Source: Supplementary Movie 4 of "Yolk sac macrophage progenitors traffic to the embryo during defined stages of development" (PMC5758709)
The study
The authors use intravital microscopy and genetic fate mapping in mouse embryos to examine how macrophages and their progenitors, which first develop in the yolk sac, behave there and by what route they might reach the embryo.

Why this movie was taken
It is one of a series filming the yolk sac of Cx3cr1 GFP/+ knock-in embryos at different ages; this one is at embryonic day 12.5. No drug or injury is applied. GFP (green) reports cells expressing the receptor CX3CR1, which in these embryos marks pre-macrophages and macrophages. There is no separate vessel stain listed for this movie; the authors identified vessel borders by natural contrast in the green channel, and yolk sac tissue is autofluorescent. Single panel, widefield epifluorescence, tissue kept at 37 °C. The printed clock runs from 0 to 80 s. Scale bar 100 µm.

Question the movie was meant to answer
At this age, do GFP+ cells travel in yolk sac vessels, and if so how often, and what are the shape and behaviour of the GFP+ cells in the tissue?

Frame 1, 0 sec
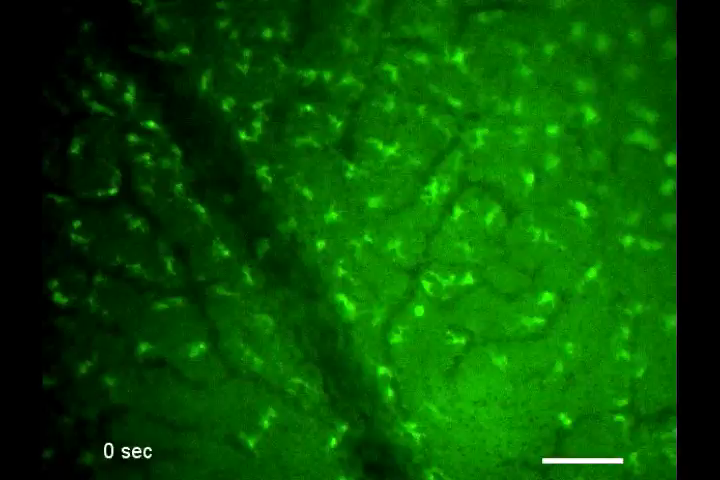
The yolk sac wall at E12.5 holds a dense resident population of CX3CR1-GFP+ cells, and most already look like differentiated macrophages. Many have irregular bodies with short branches, roughly 15-30 µm across, and they are spread through the tissue between vessels, with several lying along vessel borders.

The wall consists of an absorptive endoderm, a mesothelium and, between them, mesoderm carrying the vitelline circulation, which the embryonic heart drives. One large vessel, some 50-70 µm wide, crosses the tissue, and narrower branches form a network on both sides. The vessels appear as dark channels against the autofluorescent wall, probably because haemoglobin in the red cells absorbs light.

From other work, yolk sac erythro-myeloid progenitors produce CX3CR1+ pre-macrophages, and from about E9.5 these are thought to seed embryonic tissues through the blood. The movie asks whether that traffic still runs at E12.5: a carried cell should cross the field within seconds, while a resident macrophage should hardly move.

No GFP+ cell can be identified as travelling in this single frame. One compact, round cell, about 12-16 µm wide, lies beside a small branch, apart from its branched neighbours. It could be a less differentiated cell, a rounded macrophage or a cell held in a vessel; only its later behaviour can help separate these.

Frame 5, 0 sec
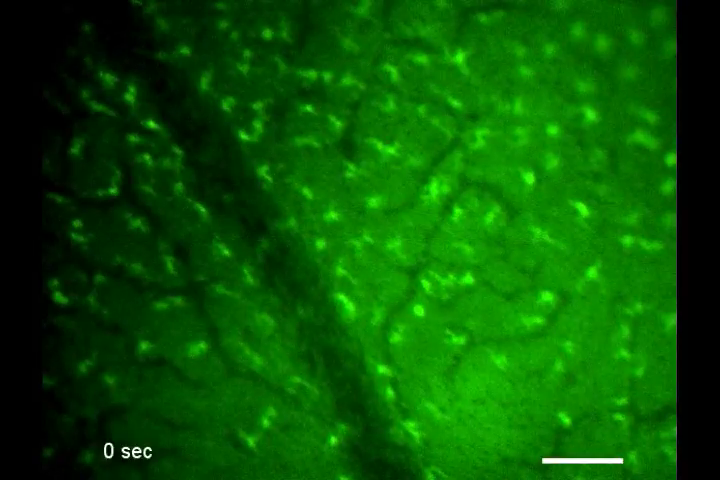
Blood is probably moving through the large vessel, while the CX3CR1-GFP+ macrophages around it stay anchored in the wall. Within less than a second the dark texture inside the lumen rearranges into new patches and lengthwise streaks, although the vessel borders and neighbouring cells hold their positions. Packed red cells passing through, and absorbing light unevenly, would explain this, but the pattern changes too much between frames to give a direction or speed.

No GFP+ cell can be followed along a vessel. A faint patch of signal within the large channel dims without travelling, so it fits a cell in the vessel wall veiled by passing blood better than a carried one.

The compact round cell also stays beside its small branch, so it is not flowing freely, though it could still be adherent or lodged. Macrophage branches look blunter, but all over the field at once, which suggests lost image sharpness, not retraction.

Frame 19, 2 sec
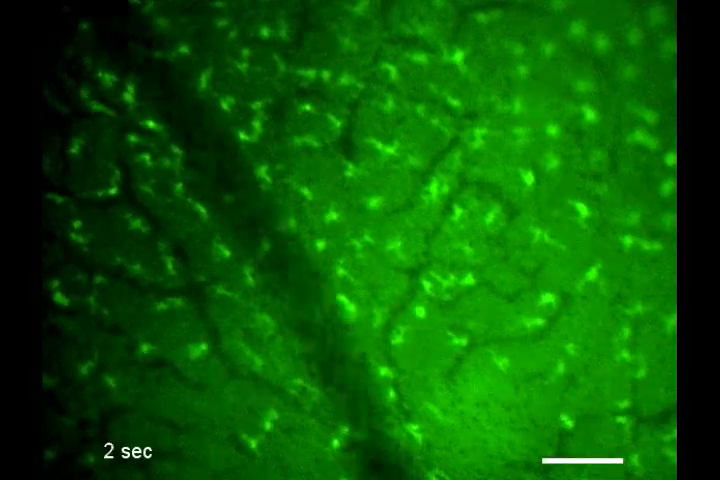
Blood keeps moving through the large vessel, while the CX3CR1-GFP+ macrophages stay in the wall. The dark patches in the lumen, probably denser groups of red cells, keep changing over these two seconds while the vessel's course stays the same. No patch can be followed well enough to give the flow direction.

No GFP+ cell can be seen travelling in the large vessel or its branches. Faint signals along the margin of the large channel become clearer or dimmer in place, which supports the earlier reading of cells in the wall or just outside it, seen through a changing depth of blood. A very fast or dim carried cell could still be missed.

The compact round cell keeps its shape and its place beside the small branch. It and its neighbours shift together by less than a micrometre, so the tissue is almost still and the cell is not migrating. Macrophages could barely crawl in two seconds, so this stillness does not show that they are immobile.

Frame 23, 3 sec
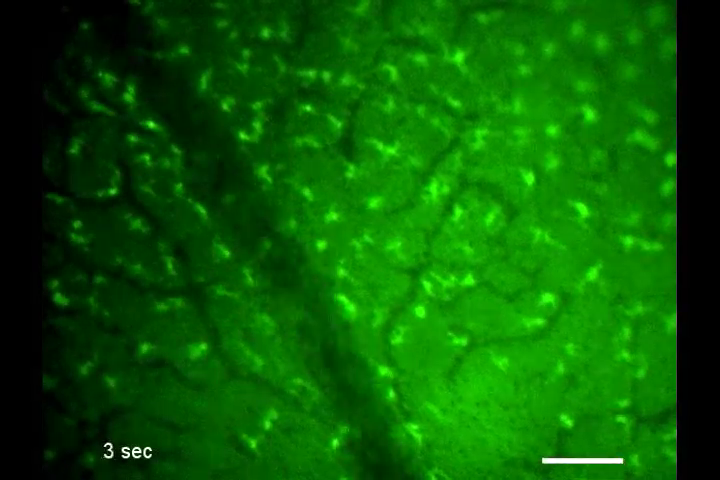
Blood in the large vessel keeps moving, but its red cells are now spread unevenly across the lumen. Over roughly half a second the dark column first looks fairly even. It then thins on one side in the lower half of the vessel, leaving the darkest strip near the opposite wall, beside a row of bright macrophages. Those macrophages and the vessel's course hold still, so the vessel has probably not narrowed; more likely, blood with fewer red cells is filling part of the lumen. Streams from joining branches that have not yet mixed could produce this, as could pulsatile flow, but no feature can be followed to give direction or speed.

Where the dark column thins, a faint CX3CR1-GFP+ cell at the vessel margin shows a slender process more clearly without changing place, further support for a wall cell veiled by passing blood.

No GFP+ cell is seen travelling, and the compact round cell stays beside its small branch.

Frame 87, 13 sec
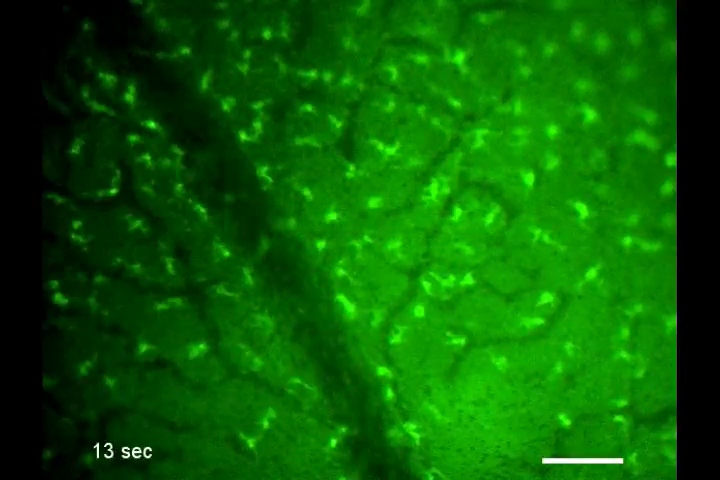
Blood keeps running through the large vessel for these ten seconds, and it slows for a moment at about 5 s, while no CX3CR1-GFP+ cell is seen travelling in it or in the branches. At 5 s the lumen breaks for less than half a second into dark grains the size of single red cells or small groups, then smooths again; the surrounding tissue looks the same just before and after, so the grains are probably red cells caught nearly still. The column, thinned on one side at 3 s, fills the lumen more broadly by about 6 s and breaks into lengthwise streaks again by 12-13 s, while the bordering macrophages hold still. This reversal supports shifting streams of denser and sparser blood over narrowing of the vessel. A bright GFP+ cell should have stood out among the slowed red cells at 5 s, though one crossing very fast at other moments could be missed.

The faint, elongated cell within the large channel's outline keeps its place as the blood changes, strengthening the case that it sits in or against the wall; a second, fainter compact signal within the outline also stays put. The compact round cell has not left its small branch, so any hold on it has lasted 13 s. Macrophage branches are crisp again in their earlier positions, confirming that their blunting was not retraction.

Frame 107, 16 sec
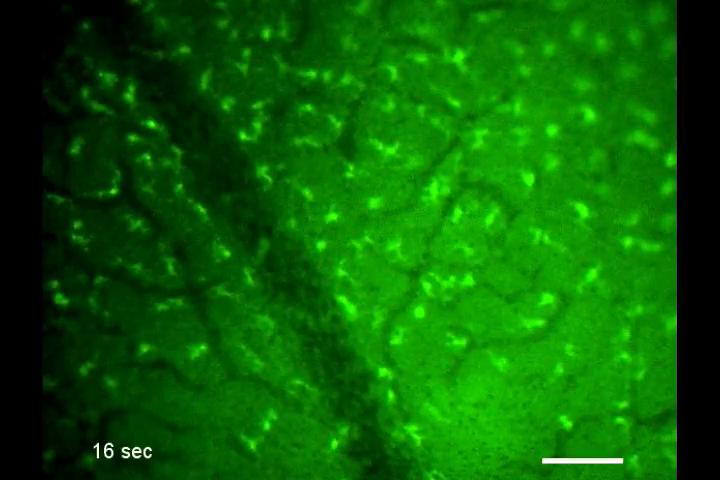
Blood flow in the large vessel is probably pulsatile, driven by the heartbeat, and slows briefly as this interval ends. For most of the three seconds the red cells blur into a smooth or lengthwise-streaked column, as fast cells would within one exposure, although compression of the movie also smooths them, so the grainy moments are the firmer evidence. Near 15 s the column turns patchier, smooths again, and at 16 s breaks into dark grains and small clumps with lighter gaps, roughly the size of single red cells or small groups. The macrophages do not sharpen at the same moment, so better focus alone is unlikely to explain it. The grains at 5 s were a similar, stronger slow phase. New images arrive only about every 0.4 s, too sparsely to time a heartbeat.

Even with the red cell texture better resolved, no bright GFP+ cell is seen among it. The elongated cell within the channel's outline shows more clearly in the thinner blood, still in place, and the compact round cell remains beside its branch.

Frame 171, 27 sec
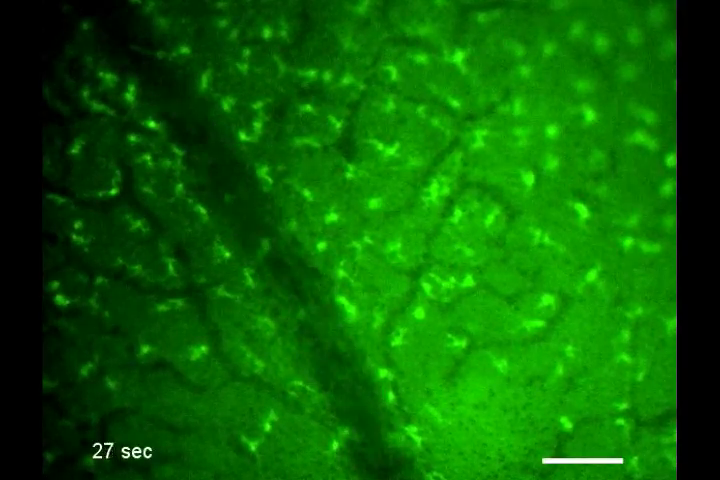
Blood in the large vessel again alternates between fast and slow phases, which strengthens the case for pulsatile, heart-driven flow. The grainy red cell column of 16 s is smooth by 18 s, turns streaky and then clumped around 20-22 s, is smooth once more at 24-25 s, and breaks into distinct clumps again just before 27 s, fading to streaks as the interval ends. The macrophages along the vessel hold their places throughout, so the red cells, not the wall, are changing. In other work the mouse heart at this age beats about 125 times a minute (PMC3951091), and vitelline artery flow shows no forward component at the end of diastole until E18.5 (PMC4227466). Near-stops between beats would therefore be expected if this vessel is an artery, but at that rate beats come about as often as new images here, so the phases seen cannot be counted as single heartbeats.

No CX3CR1-GFP+ cell is seen travelling, even in the slower phases at 22 s and near 27 s, when a bright carried cell should be easier to spot. The elongated cell within the channel's outline stays put, as does the compact round cell, now for 27 s. Tissue macrophages show no clear movement or change of branches, as expected for resident cells over so short a time.

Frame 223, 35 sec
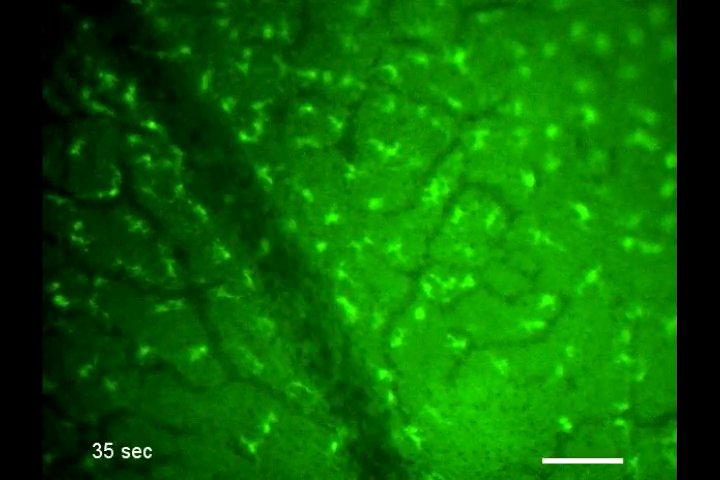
Blood in the large vessel continues its fast and slow phases, and no CX3CR1-GFP+ cell is seen travelling with it. The red cell column is patchy around 28-29 s, mostly smooth or streaked from 30 to 32 s, and at 34 s breaks into dark grains with paler gaps, as slower cells would look. Within the next image it is smooth again, and by 35 s clumps have returned, with a paler, more uneven column in its lower half, so the red cells sped up and slowed again within about a second. Grainy moments now recur at irregular spacing, which fits views that happen to catch the slow part of a faster heartbeat, though irregular flow is also possible.

The slow phase at 34 s is another good chance to spot a bright carried cell, and none stands out. The elongated cell within the channel's outline, the compact round cell beside its branch and the branched macrophages all stay put. At 35 s, this still fits a largely resident population with little or no visible traffic, but rare or very fast passages could escape notice.

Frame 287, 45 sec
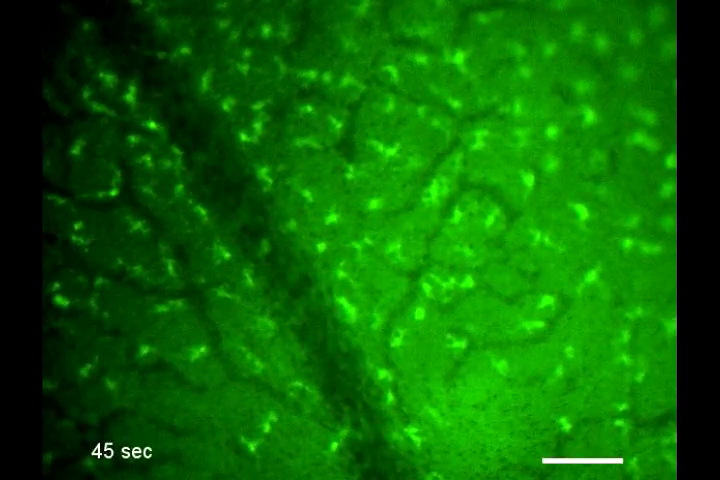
Blood in the large vessel passes through several more brief slow phases, with its red cells unevenly distributed, and no CX3CR1-GFP+ cell is seen travelling with it. The column is grainy at 37 s, streaked by about 39 s, clumped at 40 s, smoother around 41-42 s with a darker core and a paler flank on the side away from the row of bright macrophages, and grainy once more at about 43 s. Lengthwise streaks return by 44 s, and at 45 s the column breaks into patches, with pale wisps now also on the macrophage-lined side. Because those macrophages do not move, sparser blood or plasma probably shifts across the lumen; a steady stream from one joining branch would be expected to keep to one side, so pulsatile or variable mixing fits better.

The elongated cell within the channel's outline reappears in the same place after each change, and the compact round cell has now stayed beside its branch for 45 s. Macrophages keep their positions and branch patterns, though slow crawling would not show in ten seconds.

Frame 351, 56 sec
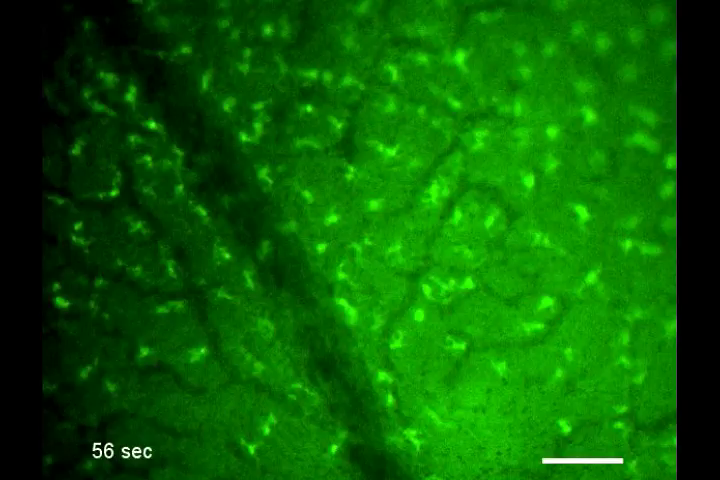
Blood in the large vessel keeps alternating between fast and slow phases, and no CX3CR1-GFP+ cell can be identified travelling with it. The red cell column is broad and smooth at 47 s, streaked and grainy at 49 s, and broken into clumps with paler gaps at 52 s, as slower cells would look. It is smooth and streaked lengthwise again at 54 s, then moderately uneven at 56 s. The bordering macrophages hold still, so the flow and packing of red cells are changing, not the vessel's width.

From 52 to 54 s a short, pale mark lies within the lumen and fades by 56 s. It does not travel, and a faint signal has surfaced at the same spot many times before when the blood over it thinned, so it is probably another dim cell in or behind the vessel wall, not a carried one. Other pale patches around it come and go within a single image, as plasma gaps between red cells would.

The elongated cell within the channel's outline stays in place, and the compact round cell has now held beside its branch for 56 s, so it is resident or firmly retained over that time.

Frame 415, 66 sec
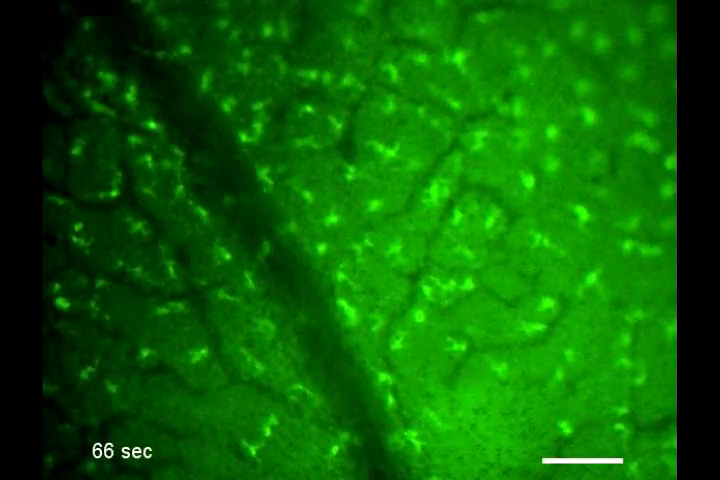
Blood in the large vessel goes through four slow-looking moments in ten seconds, and no CX3CR1-GFP+ cell is seen travelling in it or in the branches. The red cell column breaks into clumps at 57 s, is smooth by 58 s, becomes uneven in its lower half at 59 s, smooths at 61 s and is clumped again at 62 s. At 64 s it becomes grainy, with ragged edges and pale gaps, before blurring into an even column at 66 s. Bordering macrophages hold still, so the ragged edge is probably individual red cells or small groups near the wall, resolved as they slow, and not a change in the wall itself.

At 57, 62 and 64 s the red cells are distinct enough that a bright carried cell should stand out, yet none does. This adds to the evidence that traffic is rare or absent here, without excluding very fast passages. The elongated cell within the channel's outline and the compact round cell, now at 66 s, stay put, as do the branched macrophages.

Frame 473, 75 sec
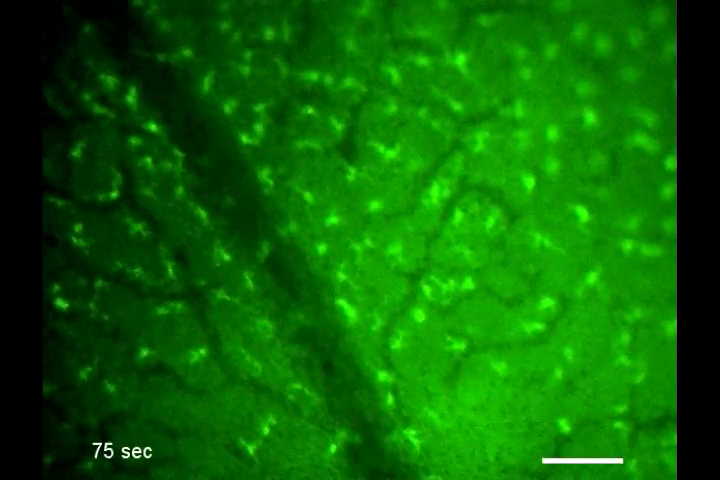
Blood in the large vessel passes through another slow-looking, unevenly packed phase, and no CX3CR1-GFP+ cell is seen travelling with it or in the branches. The red cell column is fairly even at 68 s, becomes uneven by 69 s, and at 70-72 s is patchy and streaked with pale gaps. At 74 s its middle stretch is paler and its edges blur, so sparser blood is probably passing. By 75 s a darker column has partly re-formed, still patchy in the lower half. Twice, at about 68 and 69 s, the whole wall jolts by 1-3 µm and returns within half a second. All the macrophages move together, so this is tissue movement, perhaps from the embryo or mother, not crawling. Bordering macrophages otherwise keep their line, so the vessel is not visibly constricting.

The elongated cell within the channel's outline remains in place as the blood over it thins and thickens. The compact round cell has now held beside its branch for 75 s without spreading or putting out visible branches. That rules out free flow over this time, but cannot tell a rounded tissue macrophage from a less differentiated or lodged cell. The branched macrophages also stay put, as a resident population would.

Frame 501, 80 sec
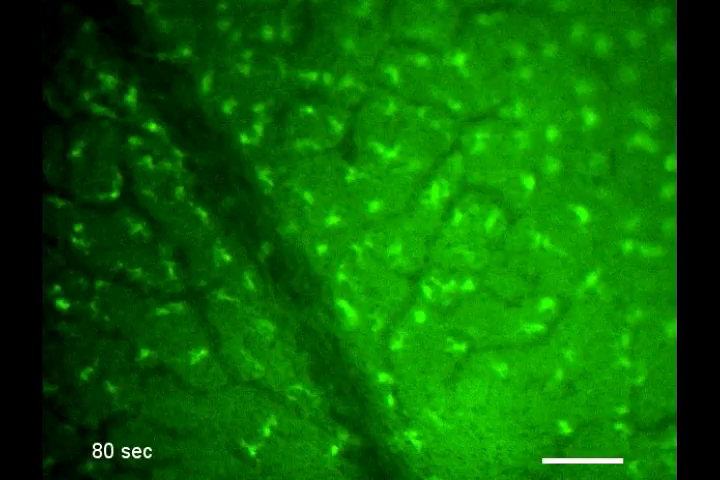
Blood in the large vessel stays in motion to the end of the film, and no CX3CR1-GFP+ cell is seen travelling in it or in the branches. The red cell column is clumped with pale gaps at 76 s, smoother at 77 s, strongly clumped again at 78 s, smoother at 79 s and streaked lengthwise at 80 s. Slow- and fast-looking phases can thus alternate within about a second, which fits heart-driven pulses, though the views remain too sparse to time a beat.

The elongated cell within the channel's outline and the compact round cell beside its branch have held their places for the full 80 s, as have the branched macrophages, whose shapes show no clear change beyond sharpness. The tissue has drifted by up to about 6 µm, and the round cell has moved with its neighbours. In this field at E12.5, the GFP+ population therefore looks resident and largely differentiated, with little or no visible traffic. In the companion movie at E10.5, by contrast, bright GFP+ cells are carried along a vessel again and again. The difference fits a decline in blood-borne seeding by E12.5, but one field per age cannot establish it; a very fast passage could also have been missed, and 80 s is too short to exclude slow crawling.

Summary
The E12.5 yolk sac wall carries heart-driven vitelline blood past a dense population of CX3CR1-GFP+ cells, most of which look like differentiated macrophages. At 0 s they have irregular, often branched bodies and lie between vessels or along their borders. They keep the same places and general shapes to 80 s, apart from a shared tissue drift of up to about 6 µm, two brief jolts of the whole wall near 68-69 s, and changes in sharpness.

Blood in the large vessel does change. Its red cells probably form the dark column, which is uneven across the lumen at 3 s and breaks into grains or clumps for less than half a second at a time, most clearly at 5, 22, 27, 34, 52 and 78 s, with smooth or streaked blood in between. Because bordering macrophages hold still, flow and red cell packing are probably changing, not vessel width. Pulsatile flow is the likeliest cause. Mouse hearts at this age beat about 125 times a minute (PMC3951091), about as often as new images arrive, so no beat can be timed. Averaged over the film, the red cell pattern tends to shift toward the stretch lined by bright macrophages, a hint of net flow that way, but it gives no consistent speed. An elongated GFP+ cell and at least one fainter signal within the vessel's outline, and a compact round cell beside a small branch, all stay put throughout.

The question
The movie answers the question partly. No GFP+ cell is identified travelling in a vessel over 80 s, so the observed count is zero in this field. The slow-looking phases, above all at 5, 34, 52 and 78 s, are the best evidence, since a bright carried cell should stand out then. In the companion E10.5 movie, filmed in the same way, carried GFP+ cells are obvious, moving at roughly 100 µm/s and far brighter than any passing change in this vessel. Very fast, dim or deep cells could still be missed; the pale mark at 54 s was probably a fixed cell showing through thinner blood. Shape is answered more clearly: most in-focus cells are irregular or branched, a few rounder. They stay in place for the whole film, but slow crawling needs longer filming. One field per age cannot establish a decline.

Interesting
The compact round cell, about 12-16 µm wide, stays beside its branch for 80 s without visible branches and moves only with its neighbours. It could be a less differentiated cell, a rounded or dividing macrophage, or a cell lodged in the vessel. Its retention is certain, its identity is not. A vessel stain, a progenitor marker such as Kit, a mitosis marker and hours of filming would separate these.

Several macrophages line the large vessel, and an elongated cell and fainter fixed signals appear within its outline. They might monitor or support the vessel, or sample blood. Their positions are clear, but whether they lie over, under or in the wall, preferential association and function are guesses. Confocal imaging with an endothelial stain, compared with random cell placement, would test association; macrophage depletion would test function.

Red cells slow and bunch for moments and are distributed unevenly across the lumen, with paler blood on different sides at 3 and 45 s. In other work, vitelline artery flow in the mouse shows no forward component at the end of diastole until E18.5 (PMC4227466), so the grainy moments may be near-stops between beats if this vessel is an artery. Pulsatile mixing of streams from joining branches could cause the unevenness. I am fairly confident of the changes, less of their cause. High-speed imaging of labelled red cells and plasma, timed to the heartbeat, would test it.

